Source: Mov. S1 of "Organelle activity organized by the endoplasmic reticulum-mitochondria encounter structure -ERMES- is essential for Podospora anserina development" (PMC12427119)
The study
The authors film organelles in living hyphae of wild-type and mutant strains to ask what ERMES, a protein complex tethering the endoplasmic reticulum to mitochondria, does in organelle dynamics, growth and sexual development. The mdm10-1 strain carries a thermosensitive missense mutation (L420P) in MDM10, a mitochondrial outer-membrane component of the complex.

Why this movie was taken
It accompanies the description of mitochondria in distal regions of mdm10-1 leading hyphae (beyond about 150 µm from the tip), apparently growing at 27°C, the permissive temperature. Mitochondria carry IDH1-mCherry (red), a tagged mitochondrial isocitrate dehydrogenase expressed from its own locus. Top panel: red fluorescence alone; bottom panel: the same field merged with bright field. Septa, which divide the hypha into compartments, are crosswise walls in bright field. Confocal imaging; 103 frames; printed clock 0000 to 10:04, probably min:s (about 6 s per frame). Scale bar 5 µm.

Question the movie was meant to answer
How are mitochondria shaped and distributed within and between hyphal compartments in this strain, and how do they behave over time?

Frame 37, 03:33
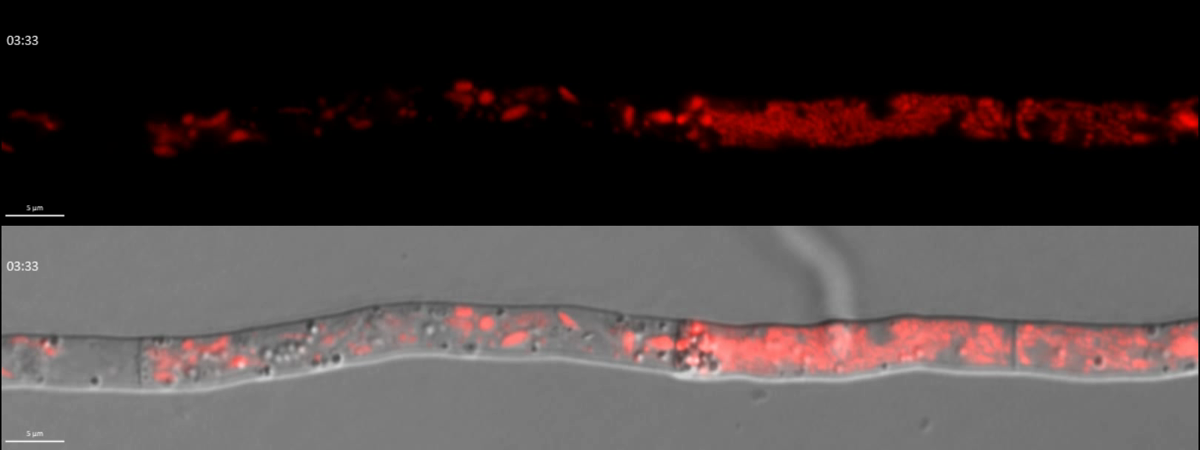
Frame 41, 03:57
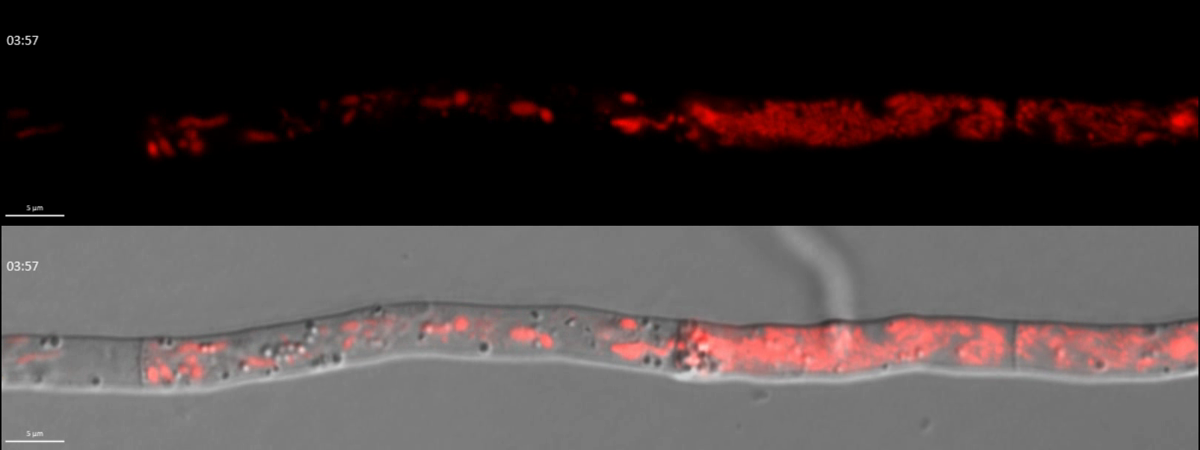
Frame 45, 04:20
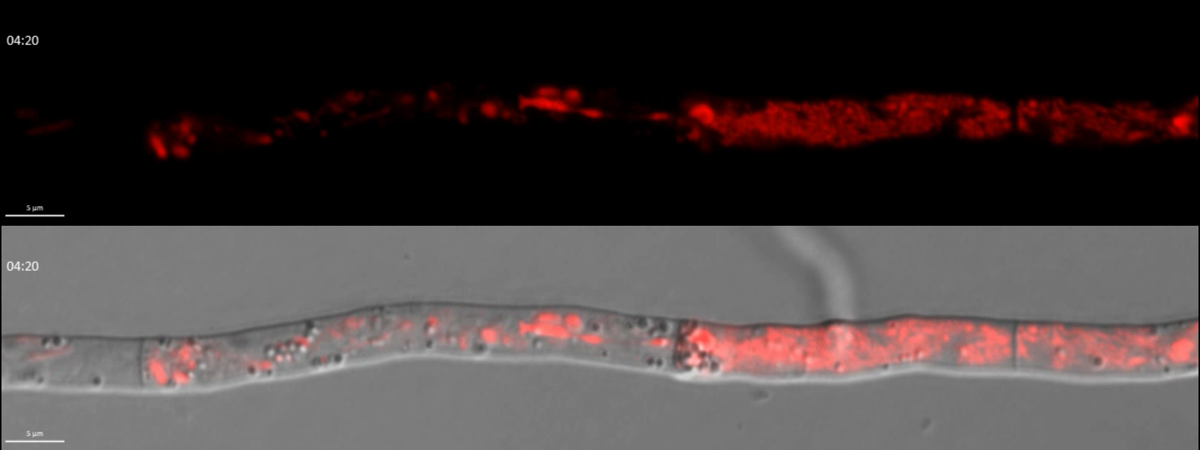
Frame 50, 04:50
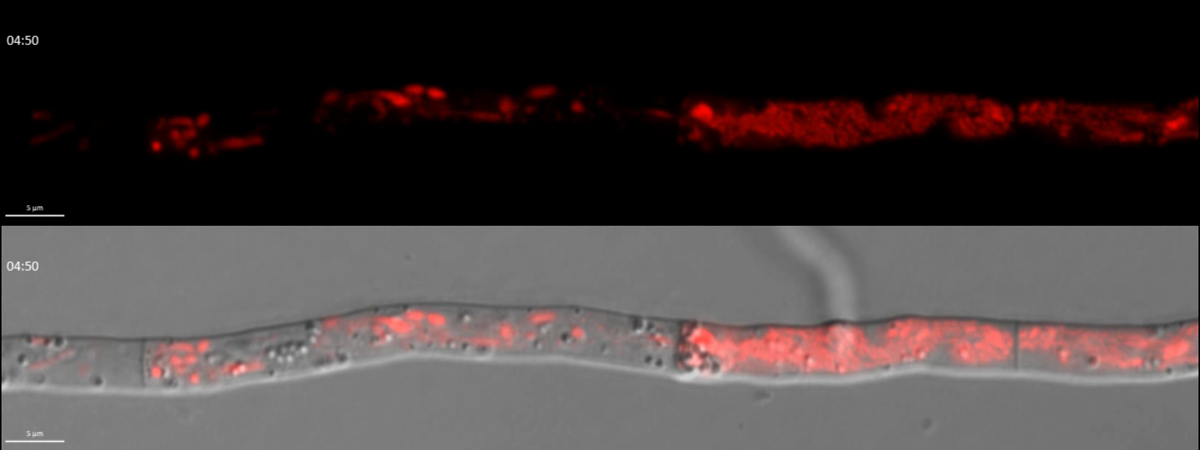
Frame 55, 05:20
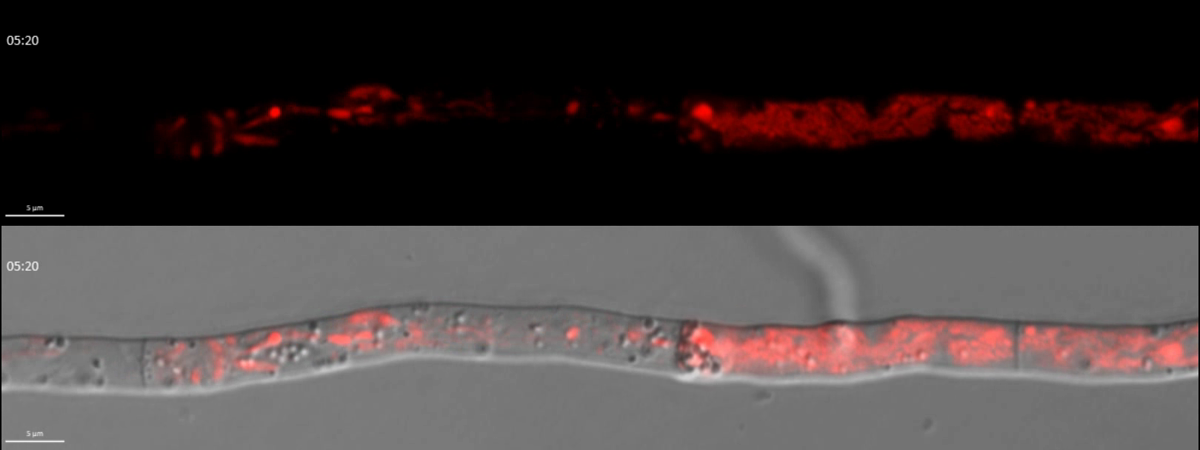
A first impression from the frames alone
Packed mitochondria creep as one body toward a septum but appear to be released across it one at a time. Seen: the packed mass and its unlabelled spaces drift toward the second septum at well under 1 µm per half minute. In discrete episodes a bright body at the crowded face is lost as one appears opposite (about 03:33-03:45, 06:25-06:31, 08:47-08:53), with matched loss and gain of matrix label. Known: septal pores can pass organelles and cytoplasm can flow along hyphae. Inference: the pore meters mitochondria, so a continuous slow push becomes intermittent release, as in a clogging orifice. This could keep a steep density step without plugging the pore. Crossing itself is not resolved.

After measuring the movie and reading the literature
Mitochondria jammed at septa appear to leak through
In the one filmed hypha of an ERMES mutant, a compartment jammed with mitochondria creeps toward a cross-wall described as blocked, yet in bursts (about five at one wall, three at the next) mitochondria appear to slip through it.

What cannot be shown here comes first: no mitochondrion was marked and followed through a pore, there is one hypha, and there is no wild-type mitochondrial movie. Crossing is inferred; cause and mechanism are untested.

In this distal mdm10-1 hypha one compartment is packed with mitochondria and its neighbour is nearly empty. The paper describes crowding and occlusion of septal pores, citing this movie and Fig. 1I. The movie suggests that these pores leak.

With stage drift removed, the mass creeps toward the sparse side at 0.55-0.8 µm/min. It is soft: at first its rear advances while its front stands still, later all of it moves. Its speed is uneven, and correlated with that of the next compartment (r 0.72).

Label is lost at the crowded face as it appears opposite in ten windows, about five clusters, at the second septum (time-shifted mean 3.4, maximum 6), and in five windows, three clusters, at the third (0.7, 3). Opposite-direction windows number three and none. The clearest cases are frames 36-41, where a body tapers to both faces and leaves a beaded thread, and 66-67, where a round body disappears and another appears opposite. At the third septum threads converge on a point.

Several measurements go against a simple reading. Gains exceed losses in six of six intervals, and the crowded compartment loses less than the sparse one gains. Two of eight clusters adjoin or overlap a vertical stage shift. Boxes with no septum between them can reach r -0.38, near the third septum's -0.41, so shapes and matched windows carry more weight than correlation.

The mass moves at 1.16 µm/min around releases and 0.51 otherwise, but I chose those windows, its speed is not significantly tied to crowded-face loss (p 0.055), one passage (36-37) came with almost no lurch, and lurches near 18, 48 and 98 came with no second-septum release. Stick-slip is therefore possible, not shown. Motor pulling is a live rival: the first train then runs 33 µm at about 0.34 µm/s. 'One at a time' fits some passages; others are trains.

That mitochondria cross septa, probably with streaming, is known. What remains new is burst-like apparent passage from a jam at septa called occluded. The deciding test is photoconverted mitochondria in volume at 1 s or faster, with a flow tracer and microtubule disruption, in mutant and wild type.

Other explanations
Motor pulling as main driver (about 35%): for, the first train stretches and runs at about 0.34 µm/s, some 30 times faster than the mass, organelles in the sparse cell move both ways, and the 36-37 passage began with almost no mass motion; against, the speed of the mass is correlated across septum 3 (r 0.72) and is higher around releases on average. Push plus pull is plausible; untested.
Focus shift (about 10%): for, 2 of 8 clusters adjoin or overlap the vertical shift of frames 26-32; against, 6 of 8 do not, frames 66-67 and 70-72 fall where y drift is steady, and direction is consistent at septum 3.
Local motion along the hypha rather than crossing (about 8%): pseudo-septa give r to -0.38, so correlation alone is weak, above all at septum 3; matched-window counts were not run at pseudo-septa. Shapes at the wall are the better evidence.
Bleaching (under 3%): red falls 34% smoothly; it cannot move label between faces, but it affects the long-term budget.
Stage drift making the creep (under 3%): opposite direction, unchanged relative to septum 3. Drift may inflate single lurches (18, 90).

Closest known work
Nearest opened: PMC12069525, Trichoderma reesei 2025 (opened, keyword passages). Same: says mitochondria, vacuoles and nuclei can cross septa, thought to be driven by cytoplasmic streaming; slow tipward drift; mostly open pores of about 225 nm. Differs: no ERMES mutant, drift followed with endosomes, no jam or bursts in the passages read. 
PMC12427119 (opened): same movie, reports packing and occlusion, not passage. 
PMC2694278 (opened): Woronin bodies tethered at the pore would reduce free flow of cytoplasm and large organelles; no mitochondrial timing. 
Seen only as abstracts: PMC2690989, PMC5745230, PMC2695808, PMC5519613 (Woronin bodies, septal closure); PMC3733929, PMC9410301 (ERMES in Neurospora, Aspergillus). 
What is left as new: burst-like apparent passage from a mitochondrial jam at septa called occluded, in one mdm10-1 hypha.

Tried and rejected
Rejected: stage drift as the cause of creep; bleaching as the cause of transfers; rigid-body creep in early frames and a steady push; correlation as sufficient proof of crossing (pseudo-septa to -0.38). Not rejected: focus shift for clusters 24-26 and 27-30. Not obtained: mass balance at the faces or between compartments. Not significant: mass speed vs crowded-face loss. Not above chance: opposite-direction windows at septum 2, 3 of them. Not run: matched-window counts at pseudo-septa; release-window speed test relative to septum 3 (the correlation with sparse gain was, unchanged at -0.33); septum 1; frames 77-79 by eye; s05 and s08 by eye.

